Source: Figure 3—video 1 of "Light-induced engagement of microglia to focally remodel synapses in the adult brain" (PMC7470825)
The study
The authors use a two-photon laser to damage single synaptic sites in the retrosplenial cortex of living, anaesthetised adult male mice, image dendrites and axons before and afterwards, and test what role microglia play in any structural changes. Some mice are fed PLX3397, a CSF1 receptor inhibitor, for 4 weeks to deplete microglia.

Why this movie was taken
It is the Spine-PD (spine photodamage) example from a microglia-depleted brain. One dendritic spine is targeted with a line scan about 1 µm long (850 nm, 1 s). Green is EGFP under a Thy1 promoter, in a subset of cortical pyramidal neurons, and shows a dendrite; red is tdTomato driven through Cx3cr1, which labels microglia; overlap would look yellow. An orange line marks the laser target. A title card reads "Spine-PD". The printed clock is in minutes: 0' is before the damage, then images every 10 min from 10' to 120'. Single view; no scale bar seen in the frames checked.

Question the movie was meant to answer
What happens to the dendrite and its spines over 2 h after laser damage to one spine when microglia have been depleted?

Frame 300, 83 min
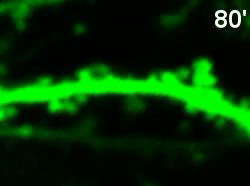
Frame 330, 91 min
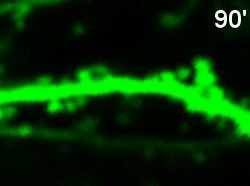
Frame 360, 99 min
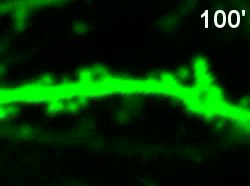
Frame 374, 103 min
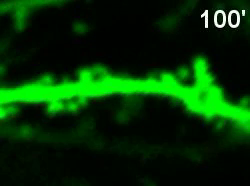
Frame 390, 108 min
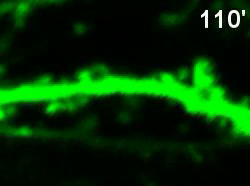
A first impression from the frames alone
A dim, knobbed structure appears late at the lost spine's site and stays. Seen: the bright head is gone at 10' and only a dim stub against the shaft is visible to 70'. At 80' a broad blob extends from the shaft. From 90' to 120' a discrete dim spot sits at nearly the same place, near where the head's tip had been, with a link to the shaft that is clearest at 100'. Inference: the damaged site may be sending out a filopodium-like protrusion. A severed, resealed remnant that was not cleared without microglia, or a passing neurite, would also fit. The focal plane shifts at 80' and 100', so the change in brightness alone is weak evidence; the stable position over four images is stronger.

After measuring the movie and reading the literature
Faint knobbed protrusion where a lasered spine vanished
In one of one microglia-depleted spine-damage movie, a faint knob appeared about 90 minutes after the laser, under a micrometre from where the destroyed spine's head had been, and stayed for the remaining half hour; it may be a new outgrowth, but a focus shift ten minutes earlier and the lack of z-slices leave that untested.

The tests that would settle this, z-slices before 80' and a 3D trace from knob to shaft, cannot be run from the movie. What follows concerns one site on one dendrite.

When a single spine is destroyed by a laser, does the dendrite leave the site empty or try again? In this microglia-depleted example the targeted head is gone by 10', leaving a broad stub that fades until 60' (94 to 19 grey levels). The published panel shows only 30', 60' and 120' afterwards and marks nothing gained at the site.

The pixels show something late. A disk about 2 um from the shaft reads 3.5-4.4 in all seven images from 10' to 70', 9.9 at 80', and 41-57 in all four from 90' to 120', while controls stay below 8. The knob holds its place within 1 px, and it is the only object in the field that is dark through 80' and lit afterwards. Signal above background bridges knob and shaft, with a dip between them; towards the neighbouring axon it falls to background. It lies about 0.9 um sideways from the old head, so it is not the old spine restored in place.

Focus is the serious objection. The images split into an early and a late focal state, stepping at 80', and knob brightness follows the main component (r=0.85). One image argues against it: at 80' the step has happened, yet there is a swollen stub and no knob. That component holds only half of the variance, so 80' and 90' may still differ in plane. The authors, who had the stacks, did not mark a gain. I put outgrowth at about 50%, off-plane unmasking at about 32%, and a fragment, another neurite or a scar at the remainder. Late appearance in the displayed images is seen; attachment, outgrowth and any role of missing microglia are untested.

It has not been shown to repeat. Neither of the two Spine-PD movies with microglia has a lasting equivalent: one has a stub near the target at 90' only, the other a late dim spot elsewhere. No second depleted Spine-PD movie exists.

The source paper is the nearest known work. It reports that depletion suppressed spine gain after damage while spine-head filopodia were independent of microglia. What would be new is a protrusion at the ablated spot itself. Other papers tie filopodia to microglial contact, and my searches found no regrowth at a laser-ablated spine, within limited coverage.

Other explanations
(1) A pre-existing off-plane remnant or neurite revealed by the axial shift at 70'-80': about 32%. For: r=0.85 with focus; late images form a focal cluster (mutual correlation 0.91-0.99, against 0.78-0.95 with early ones); other off-plane features change up to about twofold with the shift. Against: the shift has happened at 80' and the knob is missing; the rise is about tenfold; no other dark place lights up persistently. Cannot be closed without z-slices. (2) Severed, resealed head or fragment moving back into view: about 8%. For: 0.9 um from the old head. Against: absent for 70 min, then fixed in place with a bridge to the shaft. (3) Another labelled neurite, such as a branch of the faint axon 25 px below: about 7%. Against: background level (5-6) between knob and axon; a neurite running in z is not excluded. (4) Autofluorescent scar or compression artefact: about 3%. Against: late onset, almost no red, single event in the field.

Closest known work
Nearest, opened: PMC7470825 (source): filopodia from spine heads and boutons after photodamage, the spine-head type still seen without microglia. Same setting; left as new is only a possible protrusion at the patch where the spine itself was ablated, in one dendrite. PMC5964317 (passages read): microglial contact induces spine-head filopodia, head relocation and some shaft filopodia in slice culture; no damage, microglia present. PMC5007295 (passages read): microglial contact induces dendritic filopodia at P8-10, and some arise without contact; no ablated spine. PMC6060065 (passages read): dendrites bead after cortical laser injury, and filopodia become spine-like within an hour in young mice; no single-spine ablation. Go 2016 and Canty 2013, cited by the source for single-neurite damage, were not read. Searches 22-24, 27-29, 34, 35 found no report of regrowth at a laser-ablated single spine; coverage is limited to open titles and abstracts.

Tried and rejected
Lateral drift: rejected (at most 1 px). Repeated frames as independent evidence: only 13 images, counted as such. Saturation: affects the shaft, not the knob at 40-57. Global gain change: controls flat. Focus alone: weakened by the 80' image but NOT rejected (r=0.85). Search for other persistent newcomers under the same thresholds: none. Broad peak search at 80' locked onto the stub, so it was replaced by a fixed disk. A reading taken 7 px below the knob (14-22) is contaminated by the knob's own halo and was dropped in favour of (130,121), a check. Repeat in Fig 1 videos 1 and 4: no lasting equivalent, and the dendrite is displaced there, so sites are hard to map.

